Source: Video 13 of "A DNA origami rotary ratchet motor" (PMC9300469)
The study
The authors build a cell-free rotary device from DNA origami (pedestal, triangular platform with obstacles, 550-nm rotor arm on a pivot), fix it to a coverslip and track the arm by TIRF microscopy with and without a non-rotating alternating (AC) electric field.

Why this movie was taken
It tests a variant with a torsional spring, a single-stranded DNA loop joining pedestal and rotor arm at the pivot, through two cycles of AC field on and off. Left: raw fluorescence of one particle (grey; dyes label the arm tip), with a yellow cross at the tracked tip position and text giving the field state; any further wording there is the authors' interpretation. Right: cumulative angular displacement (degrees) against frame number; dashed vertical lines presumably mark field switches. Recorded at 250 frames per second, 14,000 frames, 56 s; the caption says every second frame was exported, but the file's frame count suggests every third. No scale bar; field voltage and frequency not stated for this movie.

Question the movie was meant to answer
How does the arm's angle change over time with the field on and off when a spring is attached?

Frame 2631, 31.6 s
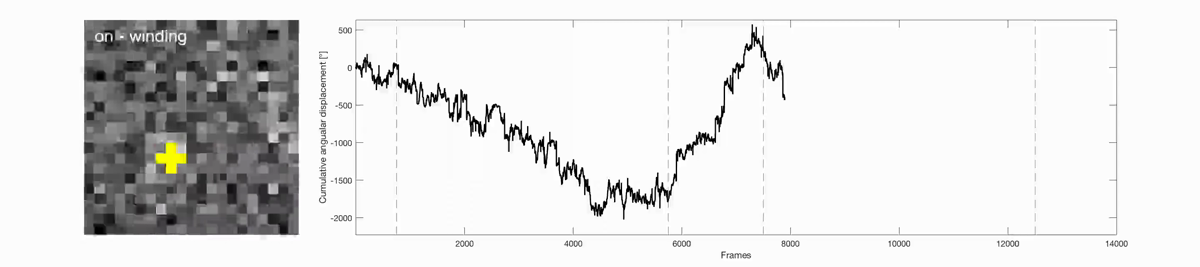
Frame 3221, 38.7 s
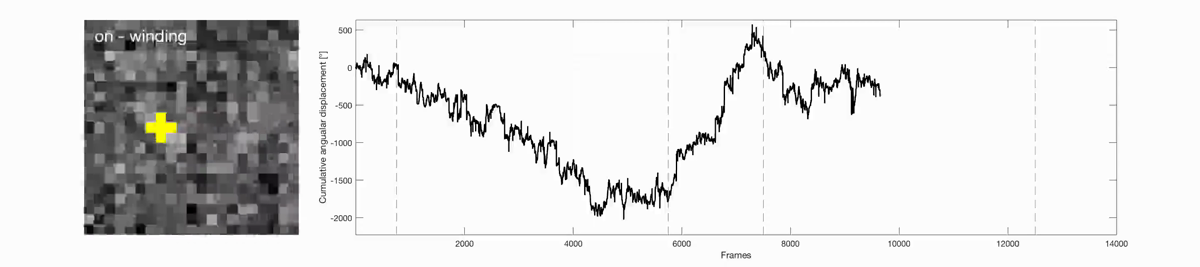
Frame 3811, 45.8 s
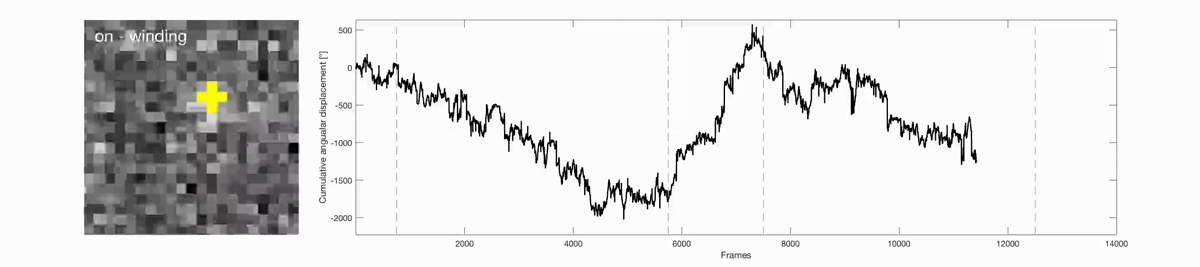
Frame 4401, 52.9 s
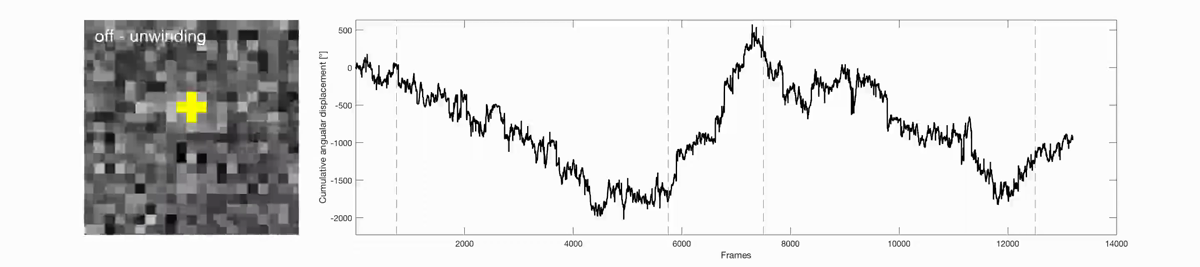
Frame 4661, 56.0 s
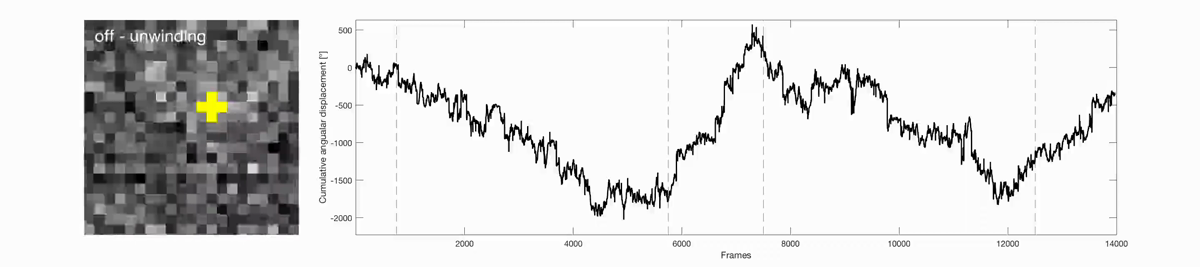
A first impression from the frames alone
The wound arm recoils faster with the field still labelled on than after it is switched off. From its second low near −1820° at 47.2 s, the arm turns back. Between about 48.5 and 50 s it gains several hundred degrees, reaching about −1200° under an 'on' label. In the next 3 s with the field off it gains only another 200 to 300°, with no visible kink at the dashed line. A constant bias against a loop torque should settle at a plateau, as in the first cycle, not give way and run back. The effective drive may have failed early (electrode or buffer change, or an altered arm-platform contact), the loop may have released a snag, or the alternating field may help a tensioned arm over obstacles in the loop's direction. A thermal run could also do it.

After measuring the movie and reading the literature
Spring-loaded DNA motor slips back before power-off
In one of its two winding runs a DNA motor with a molecular spring began unwinding about two seconds before the marked switch-off, but backward slips of similar size happen mid-run with the field on, so it is most likely random slipping rather than a special recoil.

No voltage record exists for this movie, so whether the field was on during the recoil can only be inferred from the arm, and that test is least clean exactly here.

The early turn is real, at one of two switch-offs. The arm bottoms at -1826° at 47.2 s, waits near -1650° until 48.2 s, gains 459° before the 50 s line and 317° in the next 3 s. The claim that it recoils faster with the field on is weaker. The whole off epoch averages 152°/s, its fastest 1.5 s equals the fastest of the recoil (+424° against +401°), and a random walk with similar noise gives such a slope change 10-19% of the time.

Was the arm still driven? The tip follows the 5 Hz field in on epochs of both spring movies, and two controls behave as expected. In 1.8 s windows the field signature exceeds 0.64 in 30 of 36 on windows and 1 of 21 off windows; the recoil scores 0.99. Against this, the one exception is the window just after 50 s (0.92), the pause before the rise scores 0.35, and the best-fit switch is 52.3 s, with a 95% interval starting at 50.0 s. A dimmed neighbouring spot shows no field signal just before 50 s, and another printed particle jumps back at about 48.5 s. Early loss of drive keeps about 20%.

Backward slips under drive are ordinary in the two particles measured. This arm loses 485° at 33-36 s and the Video 12 arm 614° at 29.6-31.4 s. All five slips tested, including this one, carry the field signature. The other three Fig. 4g particles show on-phase reversals by eye. A constant-bias spring model produces a rise this large somewhere in 2-20% of drives, but only 0.2-2% in the last 1.8 s. The timing was chosen after the fact, so this counts only mildly against chance. Random slipping is my reading at about 65%; the mechanism is untested, and a snag release cannot be excluded.

The trace is printed in Fig. 4g, where the text describes stalling and then immediate reversal at switch-off. For this one cycle the wording is tidier than the data. PMC11066961 treats a similar rotor as a stochastic ratchet, and PMC2759076 treats flagellar backward steps as barrier crossings. What remains is a caution about one trace, not a new mechanism. A voltage log with several tracked neighbours would settle it.

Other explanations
1) Drive lost early or label misaligned by about 2 s (about 0.2). AGAINST: recoil lock 0.99; log-likelihood for switch-off at 48.2 s is 6.3 below the best and 3.7 below 50 s; the 5.010-5.016 Hz line limits frame-clock error to 0.2-0.3%, under 0.2 s at 50 s, if the field was exactly 5 Hz. FOR: the neighbouring spot scores -0.10 to -0.12 just before 50 s against 0.41 ± 0.18 held-out on, but it had dimmed from 1.49 to 0.43; target pixels 0.30 (on 0.42 ± 0.16; off -0.02 to 0.25); another Fig. 4g particle with the same printed schedule jumps up at about 48.5 s (same recording or not is unknown). The misplaced lock after 50 s also shows that label and signal do not agree cleanly.

2) Snag release or altered arm-platform contact (about 0.08). No direct test possible; the rise is gradual.

3) The field helps the wound arm unwind over obstacles (about 0.05). Needs a significant on-off speed difference; not found.

4) Unwrapping or tracking error (about 0.02). Cross present in 548 of 584 sampled frames; the slow rise is not one 360° slip.

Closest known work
PMC9300469 (opened, source): the same trace, with stalling and unwinding claimed; the early upturn is plotted but unremarked. Nearest.

PMC11066961 (opened by keyword): DNA rotor driven at 5 Hz, described as a stochastic ratchet; notes that an earlier two-strand joint wound up until the arm stalled. No recoil under drive in the passages read.

PMC2759076 (opened by keyword): flagellar motor as a random walk in a tilted corrugated potential with occasional backward steps; same kind of explanation, different motor.

Vogt et al., Nat. Phys. 2023 (DNA torsion springs): seen only in a reference list; not found by search, not read.

Left as new: only the remark that one printed cycle reverses about 2 s before its switch-off label.

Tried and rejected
(a) Frame-clock error as cause of an early switch: too small. (b) Pixel template scored on its own training window seemed to show the field lost at 47.2 s (1.92 to 0.42); held-out scoring removed most of that contrast, leaving a deficit in a dim neighbour. (c) Kink at 50 s: not significant. (d) Lock-in mean alone (0.63 ± 0.34): too imprecise. (e) My earlier statement that off windows never exceed 0.64 was wrong: it came from windows starting at 50.2 s; the window starting at 50.0 s scores 0.92.

